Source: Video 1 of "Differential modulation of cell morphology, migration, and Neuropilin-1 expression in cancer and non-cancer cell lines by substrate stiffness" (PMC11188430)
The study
The authors grow human non-tumoral and tumoral cell lines on polyacrylamide hydrogels of 0.15, 3.43 or 80 kPa, coated with poly-L-lysine, and compare cell shape, migration and expression of the receptor neuropilin-1.

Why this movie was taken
It belongs to a set comparing HPrEC (normal human primary prostate epithelial cells) and PC-3 (metastatic prostate cancer cells) on the three stiffnesses. Cells had been on the gel for 48 h. No knockdown is described for this set. Imaging is phase contrast, with no fluorescent marker, in a single panel. Frames were taken every 20 s for 2 h 30 min, which fits the 450 frames in the file. No clock or scale bar is visible in the frames shown.

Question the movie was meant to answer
On this substrate, what does the cell edge do over time, and does the cell change shape or position?

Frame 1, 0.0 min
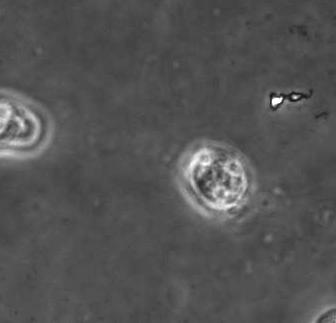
The main cell here is an isolated epithelial cell, probably a normal prostate HPrEC on the 0.15 kPa gel, though nothing in the frame confirms either. An adherent cell normally spreads by polymerising actin against its membrane, while integrin adhesions transmit actomyosin pull to the substrate. Poly-L-lysine first holds cells by charge; integrins probably need matrix proteins that the cell secretes or adsorbs from the medium. In other cell types, very soft gels yield under that pull, so adhesions rarely mature and cortical tension keeps the cell round. The movie tests whether the edge can still protrude, and whether any protrusion becomes spreading or migration.

After 48 h on the gel, this cell remains compact and slightly oval. Its bright phase halo indicates a thick body, and no broad, flat lamella is evident. Its interior is crowded with granules and round, vacuole-like bodies that hide any clear nucleus; these could be endocytic compartments or signs of stress. The margin is mostly smooth, but on the side away from the partly visible neighbour it is fainter and irregular, perhaps a small ruffle or bleb. That neighbour, also thick and haloed, does not touch it. A single frame cannot show whether the edge is active or the cell is moving.

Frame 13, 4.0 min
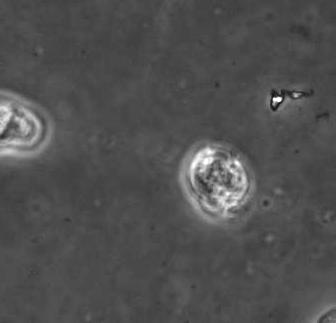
The cell is remodelling its edge locally without spreading or moving. A granular patch already lies outside the cell body at the fainter, irregular margin. Between 1.0 and 1.3 min a focus shift changes the whole cell at once, so the moment when this patch becomes a bulge cannot be timed. When focus returns close to its starting level, at about 3.0 to 3.7 min, the smooth rim of the body stays broken there and the patch forms an uneven bulge, which is still present at 4 min, while the rest of the outline and the cell's position barely change. The vacuole-like bodies fade and partly return with focus, so they cannot be read as fusion or loss.

Cortical actomyosin may be pushing cytoplasm into a weaker stretch of cortex, or actin there may be rebuilding a ruffle into a thicker protrusion. A typical bleb in other cells expands in 10 to 30 s and retracts over 1 to 2 min (PMC4632591), so this granular, lasting bulge fits a simple bleb less well. Without a flat lamella or forward shift of the body, there is no sign that it has gained useful traction.

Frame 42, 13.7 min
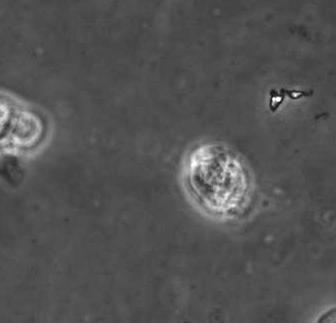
The cell keeps its edge active at the same site but still converts none of this into displacement. The granular bulge from the earlier note persists for about ten minutes, which argues further against a simple, quickly retracting bleb. By 12 to 13.7 min its contour has become a lower, broader rim, and a faint, thin fringe seems to reach just beyond it, away from the neighbour. This could be the start of an actin-driven lamella, but the fringe is close to the limit of the phase halo and needs to persist. The body stays oval and in place, so cortical tension probably still outweighs any grip on the gel. The granules rearrange a little, though focus shifts explain part of that.

The neighbour itself barely changes. A dark band has divided its visible part into two rounded lobes since the first frame, so this is a standing feature, perhaps two adjoining cells or one folded cell, and not a division under way. A dark patch absent at 13.4 min appears beside its lower margin at 13.7 min, and the deeper notch seen there comes with it. An arrival within 20 s is faster than most cells could extend a protrusion; drifting debris is more likely, though extruded material remains possible.

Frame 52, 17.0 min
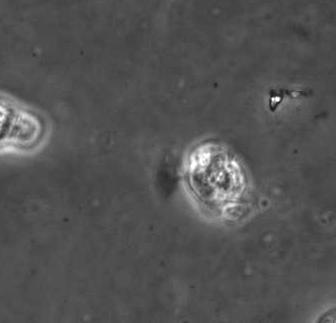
The main cell keeps reshaping the same stretch of edge, and the granular bulge now forms a distinct rounded lobe. Its inner border sharpens gradually from about 14.4 min, and by 17.0 min a bright outline sets it off from the cell body. Focus strays at 15.4 to 16.4 min, but it is similar at 15.0 and 17.0 min, so the lobe's sharper outline is probably real. Cytoplasm is probably held in a pocket behind a local constriction of cortical actomyosin; a folded ruffle or a second small cell pressed against this one would look similar. Next to the lobe, the lower flank also swells outward from about 14 min as a smooth, granule-poor fringe, by roughly a twentieth of the cell's width. The cortex there may be yielding to internal pressure, or a thin ruffle may be extending. The body remains oval and in place, so the edge activity still yields no traction.

The dark patch was not a protrusion of the neighbour, as I allowed earlier: it travels to the main cell within about three minutes, tumbling and blurred, as debris carried by the medium would. The neighbour's two lobes stay joined across a dark boundary, without visible separation.

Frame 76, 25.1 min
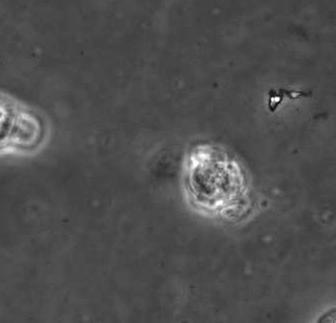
The main cell swells and then draws in its lower flank around a fixed base, with no net movement. The lobe has outlasted the focus shift. From about 21 min its straight, bright border with the body gives way to curved, nested contours, and the lobe looks rounder and broader. Nested contours suggest folded membrane or overlapping surfaces, so a ruffle now seems as plausible as a pinched pocket; a second small cell still cannot be excluded.

The adjoining lower flank bulges most at about 20 min, and by 25 min its outer limit has drawn back by about a twentieth of the cell's width. By 23.7 to 25.1 min its clear rim has narrowed, granular cytoplasm lies close to the margin and the notch beside the lobe is deeper. Cortical actomyosin is probably pulling that flank inward after a brief outward swelling that lasted about ten minutes. The faint fringe beyond the lobe persists without advancing, which suggests weak contact with the gel at most.

The debris has stalled beside the cell and blurred, probably loosely caught above the focal plane. The neighbour's lobes remain joined.

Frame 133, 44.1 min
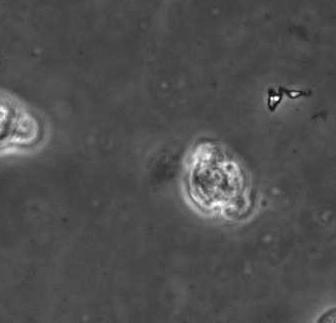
The main cell continues to deform at both ends while staying anchored in place. From about 31 min the lobe regains a sharp, hooked border, and by 38 to 44 min it is a compact, rounded pocket of dark, granular cytoplasm beside a persistent notch. Cortical actomyosin is probably maintaining that constriction, though a curled ruffle or a small attached cell would still fit. The pointed fringe beyond the lobe is no longer distinct, which weakens my suggestion of an early lamella.

At the opposite end, the broad, angular shoulder rounds into a narrower dome between about 35 and 41 min, as expected if cortical tension redistributes around the cell. The lower flank swells outward a second time, from about 28 to 36 min and slightly farther from the lobe than before, then draws in by 41 to 44 min to a close, sharply doubled contour. Its outer limit moves by roughly a twentieth of the cell's width each way. A flank that swells and recoils twice suggests alternating yielding and contraction of the cortex.

The neighbour's exposed lobe tapers but remains joined. The main cell's body has not shifted relative to nearby fixed debris, so this slow remodelling still produces neither spreading nor migration.

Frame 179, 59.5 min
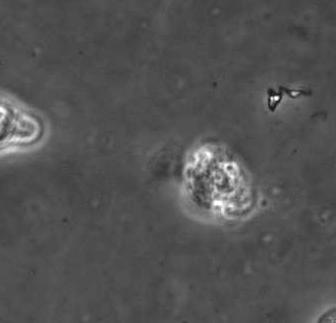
The main cell pushes its lower flank outward for a third time, still without leaving its spot. The sharp double contour there fades from about 49 to 52 min, and dark granular cytoplasm comes to lie close to the side margin. Between about 47 and 58 min the flank's outer limit moves out by nearly a tenth of the cell's width, and a smooth, pale crescent lies outside the granules. This is larger than the earlier swellings and still held at 59.5 min. Focus varies within this period without following the outward movement, so it is probably real: a granule-free fringe pushed out by internal pressure as a broad, shallow bulge, or a thin sheet extended by actin. It is far slower than typical blebs in other cells, which expand in 10 to 30 s (PMC4632591).

The lobe loses its clear inner border and flattens into curved bands continuous with the body, while the bright notch at its base remains. This weakens my earlier ideas of a pinched pocket or a separate small cell and favours folded cortex or a ruffle.

The neighbour's exposed lobe rounds and tapers again, so its shape change looks reversible. The main cell's body stays in place, so the swelling does not become migration.

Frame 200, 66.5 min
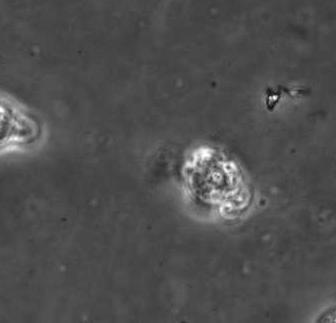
The main cell keeps folding the same patch of edge without spreading or moving. The lobe, which had flattened into curved bands, curls up again: from about 61.8 min its end beside the notch hooks inward, and by 64.1 to 66.5 min it forms a small, rounded knob. This return to an earlier shape fits a flexible cortical fold or ruffle that actomyosin repeatedly bends and relaxes, better than a protrusion gaining adhesion to the gel.

The pale crescent on the lower flank persists, but its outer limit does not advance. By 66.5 min it has a smooth, darker inner zone where the granular margin lies slightly farther in. Organelles may be withdrawing from a clear cortical fringe, although focus on a steep flank could also produce this, so it still does not count as spreading.

The central ringed body sharpens, probably mostly through focus. The neighbour's exposed lobe narrows again, another change in shape without migration. Cell and fixed debris keep their spacing.

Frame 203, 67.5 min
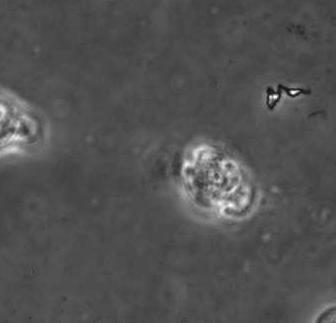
The main cell shows no clear change of shape or position over this minute. What changes is the optical plane: between 66.8 and 67.1 min the fixed debris sharpens and the small dark specks fade, while the cell's contours change together. The lobe's rounded knob now appears as a longer hook around a dark band that follows the outer margin. Because the cell is thick, this is most likely another level through the same curved cortical fold, although a small actomyosin-driven unbending cannot be excluded.

This weakens my last note: if focus alone can turn a knob into a hook, some of the lobe's apparent curling and flattening may not have been real bending. The lower flank's dark inner zone also becomes less distinct while its pale outer rim stays in place, so organelle withdrawal there is now less convincing. The neighbour's outline is likewise nearly unchanged. The cell still shows neither spreading nor migration.

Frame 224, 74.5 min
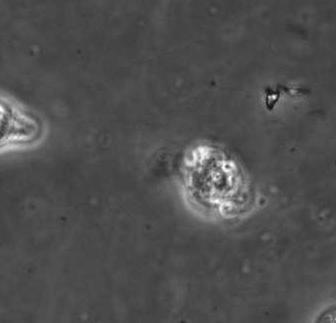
The main cell draws its swollen lower flank back in and rearranges its cortex in place, without spreading or travelling. Focus wavers through this interval, so the safest comparisons are between similar levels, such as 67.8 and 73.5 min, or 69.5 and 74.5 min. Between them, the lobe's bright, granular interior becomes greyer and less distinct, and the smooth pale crescent on the lower flank is replaced by fine contours parallel to its edge. The outer limit along the part of the flank farther from the lobe moves inward by about a twentieth of the cell's width. Cortical actomyosin is probably pulling back part of the fringe, whose membrane may be gathering into shallow folds. This withdrawal gives no sign of new grip on the gel.

The tight curl beside the notch at 74.5 min follows another focus shift, so it is weak evidence for fresh bending. The central ringed body stays in place, which argues against large-scale cytoplasmic flow.

The neighbour's exposed lobe tapers again, most clearly by 74.5 min, but its tip does not advance; focus sharpens this change too.

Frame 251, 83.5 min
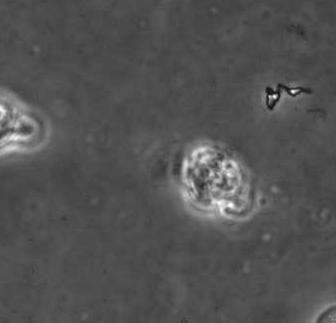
The main cell rearranges its cytoplasm along the side facing the neighbour, again without spreading or moving. The focal plane alternates, but 83.5 min closely matches 77.5 min: between them the pale crescent on the lower flank narrows, while dark granular cytoplasm and fine streaks come to lie nearer the margin. The crescent is therefore not behaving as a steadily advancing lamella. Cortical actomyosin may be drawing that thin fringe in, or granules may be flowing into it; a slight tilt of the thick flank would look similar.

At the shoulder, the dense bright patch opens by 78.8 to 82.2 min into a looser ring around small dark bodies, so vesicles or vacuoles there are probably shifting.

The lobe shows a hook at 77.5 and 83.5 min and a tight curl at the other focal level, which supports one lasting cortical fold seen at two heights over these minutes. That does not cancel the inward curling before 64 min, which appeared at a steady focal level. The neighbour's rounding follows focus too.

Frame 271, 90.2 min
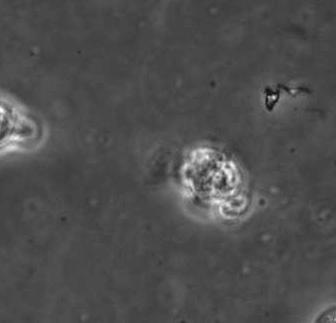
The main cell pushes a clear fringe out along its lower flank again, still without migrating. At 84.5 min dark granular cytoplasm and fine streaks reach almost to this margin. By 86.9 min they have drawn inward, leaving a smooth, pale crescent that persists to 90.2 min. Matched focal levels at 84.5 and 90.2 min show the difference, so focus alone is an unlikely cause. Over the same minutes the outer limit moves out slightly, by about 3% of the cell's width, while the granules retreat, so the flank is both clearing and swelling. The membrane has probably lifted away from the granular cytoplasm as a broad, shallow bulge, or a thin actin-rich sheet has extended; phase contrast cannot separate these. The change reverses the narrowing I described at 83.5 min, so this flank swells and recoils repeatedly, without gaining grip that moves the body.

The lobe's curl becomes slightly more enclosed at the matched level, so some real bending may accompany the focus effect. The neighbour shows no clear advance.

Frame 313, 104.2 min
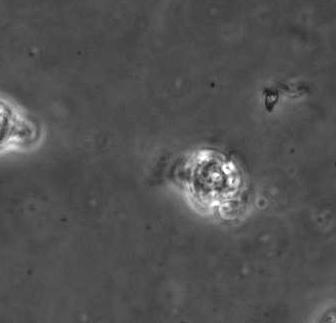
The main cell draws its lower flank in while the side facing the neighbour pushes out, still without migrating. The pale crescent is broad at 92.5 min. By 97.2 min granular cytoplasm occupies most of it, leaving a thin, sharply contoured rim that lasts through 101.9 min. Similar focus at 92.5 and 97.2 to 99.6 min makes this a real change. The flank's outer limit moves in by nearly a tenth of the cell's width, so the fringe is withdrawn as well as refilled, probably by contraction of the cortex beneath it.

From about 96.5 to 98 min the neighbour-facing margin loses its scalloped outline and becomes angular, and by 104.2 min a grey, finely banded wedge separates it from the granular interior. Its edge moves out by roughly a twentieth of the cell's width as the flank retracts, so fluid may be shifting from one side to the other; the order fits but does not prove it. The blurred debris beside it and a focus shift in the last frame could exaggerate the wedge, which must persist before it counts as spreading.

The lobe's bright curl dims into a smaller, granular knob by 97.2 min, before that shift, so some real remodelling of the fold is likely. The neighbour shows no clear advance.

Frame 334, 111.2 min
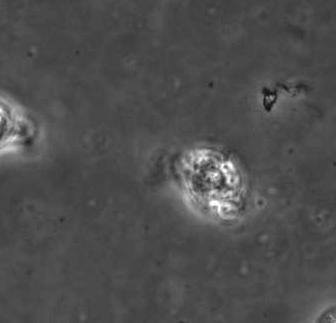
The main cell fills its neighbour-facing side with granular cytoplasm and draws that edge back in, still without spreading or migrating. The grey wedge remains visible after 104.2 min, so the focus shift did not create it, but by 111.2 min its edge has retreated by about a twentieth of the cell's width. Between about 105.6 and 110.2 min bright granules spread into its base, while the dense patch at the shoulder loosens into scattered spots. Similar focal levels at 107.6 and 111.2 min support part of this as real redistribution. Organelles are probably moving into the region as the cortex recovers, which fits a refilled bulge better than the thin, organelle-free lamella I considered. The blurred debris still hides part of the wedge's outer limit.

Over the same minutes the lower flank's sharp inner contour fades into fine streaks, as its cortex relaxes from the drawn-in state. The lobe's broad, pale ring shrinks to a smaller, brighter, hooked knob by 108.9 to 110.2 min, so the fold itself is probably bending. The neighbour's tip gains a dark spot but does not advance.

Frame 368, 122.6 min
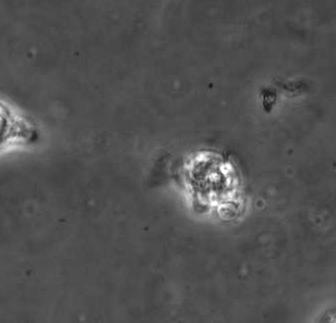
The main cell drives a new bulge from the base of its lower flank, next to the existing lobe, still without moving away. A grey, granule-poor pocket opens as a narrow band along the inner side of this margin at 112.6 to 113.6 min, although it looks fainter at other focal levels. From about 112 to 119 min the flank's outer limit moves out by roughly a twentieth of the cell's width, and by 119.6 to 122.6 min the pocket is a compact, rounded bulge with the flank above it drawn inward. At the same focal level, 113.3 min shows a long band and 122.6 min a round pocket, so the rounding is real. Cortical actomyosin is probably tightening the upper flank and pushing cytoplasm into a weaker stretch below. A slow bleb fits too, but the bulge rounds up rather than flattening, so it gives no sign of traction.

The lobe rounds from a bright hooked knob into a ring enclosing grey cytoplasm, which brings a closed pocket or large vacuole back into consideration alongside a fold.

The neighbour-facing wedge does not advance. The neighbour's tip tapers between matched focal levels, so focus does not explain all its rounding and tapering, as I suggested at 83.5 min.

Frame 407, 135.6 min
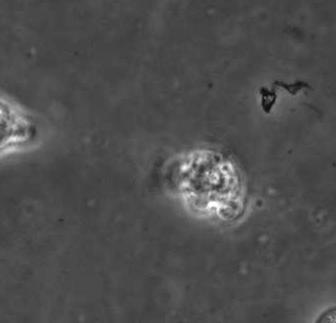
The main cell takes back one bulge and pushes out another, without changing position. The small bulge at the base of the lower flank shrinks from 124.9 min and merges into a smooth, convex, granule-filled margin by 129.0 min. Focus is steady over those minutes, so the loss is real, and it favours a slow, bleb-like bulge refilled by a recovering cortex.

On the neighbour-facing side, granular cytoplasm first draws into a blunt point by 126.9 to 129.0 min. A smooth, pale arc then rounds out beyond it at 133.6 to 135.6 min, enclosing grey, granule-poor cytoplasm. Focus shifts before 131.3 min but then changes little, so the arc is probably a true bulge, although debris blurs its limit. Cortical tension may be squeezing fluid from the lower flank toward this weaker stretch; the order fits but does not prove it. This dome suggests pressure rather than a flat, gripping lamella.

The lobe's ring opens mainly with focus, and the neighbour's tip does not advance.

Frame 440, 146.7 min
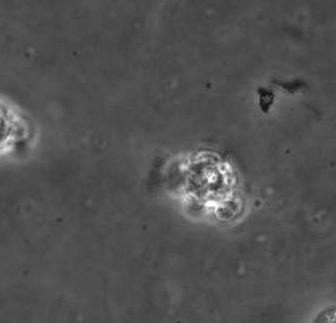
The main cell holds its neighbour-facing bulge and swells its lower flank once more, without turning either into migration. The pale arc lasts the full 11 minutes with little outward advance, while bright granules at its base thin out, especially the lower cluster, and the grey, granule-poor zone deepens inward. Organelles are probably being held back behind a cortical barrier while fluid fills the bulge. A typical bleb in other cells is retracted within 1 to 2 min (PMC4632591), so this looks more like a lasting bulge with a weak or slowly rebuilding cortex, though phase contrast cannot show its actin.

Between about 135 and 143 min the lower flank's outer limit moves out again, by nearly a tenth of the cell's width, and a grey, granule-poor pocket opens beside the lobe. Both sides are now swollen together, so a simple exchange of fluid between them no longer accounts for the whole pattern. Under the top margin, smooth curved bands replace some of the granular texture from about 141 min, which suggests local clearing or shallow folding.

The neighbour's tip blunts from a point into a rounded end by 145.0 min, pulling back slightly as its dark spot shifts to the lower side. Neither cell migrates relative to the fixed debris.

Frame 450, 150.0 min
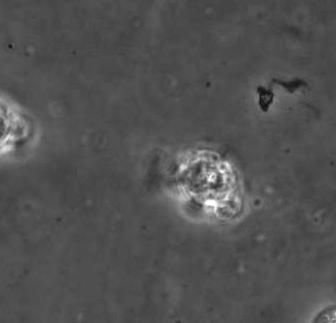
The main cell abruptly loses the smooth contour of its neighbour-facing bulge, while its body stays in place. The pale arc is clear at 146.7 min, breaks up from 147.0 min and is largely gone by 147.6 min, leaving an uneven edge with dark gaps. It does not regain its form at 148.6 or 150.0 min, when focus is again similar, so focus alone does not explain the loss. This corrects my view of a lasting bulge. The whole field also makes its largest sideways jump of the movie at 146.0 to 147.3 min, so a disturbance of the dish, or a tug by the attached debris, could have ended the bulge. Actomyosin may instead have pulled a bleb-like membrane back; local rupture or sudden ballooning into a thinner, wider bulge also remains possible, and a faint contour farther out, around the debris, leaves that last option open.

The grey pocket beside the lobe darkens and fades with focus, while the lower flank stays swollen; the neighbour's tip does not advance. Over the 2.5 h, the cell's edge repeatedly bulges, folds and recoils, but this produces neither lasting spreading nor migration. That fits strong cortical tension with weak traction, although neither was measured here.

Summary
The main cell stays thick and anchored while one side of its cortex swells and recoils, probably because actomyosin tension and cytoplasmic pressure act on an edge with little grip. Compact and oval at 0 min, it has a granular bulge by about 3 min on the side away from its neighbour. This becomes a distinct lobe by 17 min and persists to 150 min, curling and relaxing, with focus shifts exaggerating some of it. The lower flank next to the lobe moves outward at about 20, 35, 60, 89 and 119 min and again from 135 min to the end. In between it draws back, most fully near 12, 43, 105 and 128 min. The larger swings are nearly a tenth of the cell's width, and a clear, granule-poor fringe or pocket usually accompanies the outward phase. The neighbour-facing side pushes out near 104 min as the flank retracts, draws back by 111 min, and forms a smooth bulge by 133.6 min. That bulge breaks up at 147.0 to 147.6 min. The neighbour's tip changes shape without advancing.

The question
The edge bulges, folds, clears and refills, so the cell changes shape locally but does not measurably change position. The movie answers the position part clearly: between 0 and 150 min the cell moves less than about 3% of its own width relative to a nearby fixed particle, and the rest of its apparent shift is stage drift. It answers the edge part only partly. The flank's swelling and recoil do not follow focus, so they are well supported, but focus shifts, the phase halo and blurred debris hide fine protrusions. No broad, lasting lamella is seen. One main cell, with cell line and stiffness unconfirmed, cannot show that soft gel causes this behaviour.

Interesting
The lower flank swells at least six times, about 15 min apart at first and about 25 to 30 min apart later. Typical blebs in other cells expand in 10 to 30 s and retract over 1 to 2 min (PMC4632591), so these could be slow bulges fed by shifting cortical tension, or thin sheets that extend and fail to hold. I am confident that the swelling recurs, but too few cycles were filmed to call it an oscillator. Labelled myosin II and membrane, with low-dose blebbistatin, would test this at fixed focus.

The lobe stays at one site for nearly the whole movie, beside the flank that swells. It could mark a weak or specialised cortical patch, without the traction needed to migrate. Persistence is fairly certain; its nature is not, and an attached small cell remains possible. Membrane and F-actin labels imaged in 3D would distinguish these.

The neighbour-facing side pushes out as the flank retracts near 104 and 128 min, which suggests cytoplasm shifting between two weak regions, but both are swollen by 140 min. It also lies beside debris that arrived by about 17 min and stayed; contact might alter the cortex, or the match may be coincidence. The abrupt end of the bulge coincides with a jump of the whole field, so disturbance, retraction and injury all remain possible. Confidence is low for each. Placing coated beads against cells would test contact; propidium iodide and annexin V would test membrane damage and death.

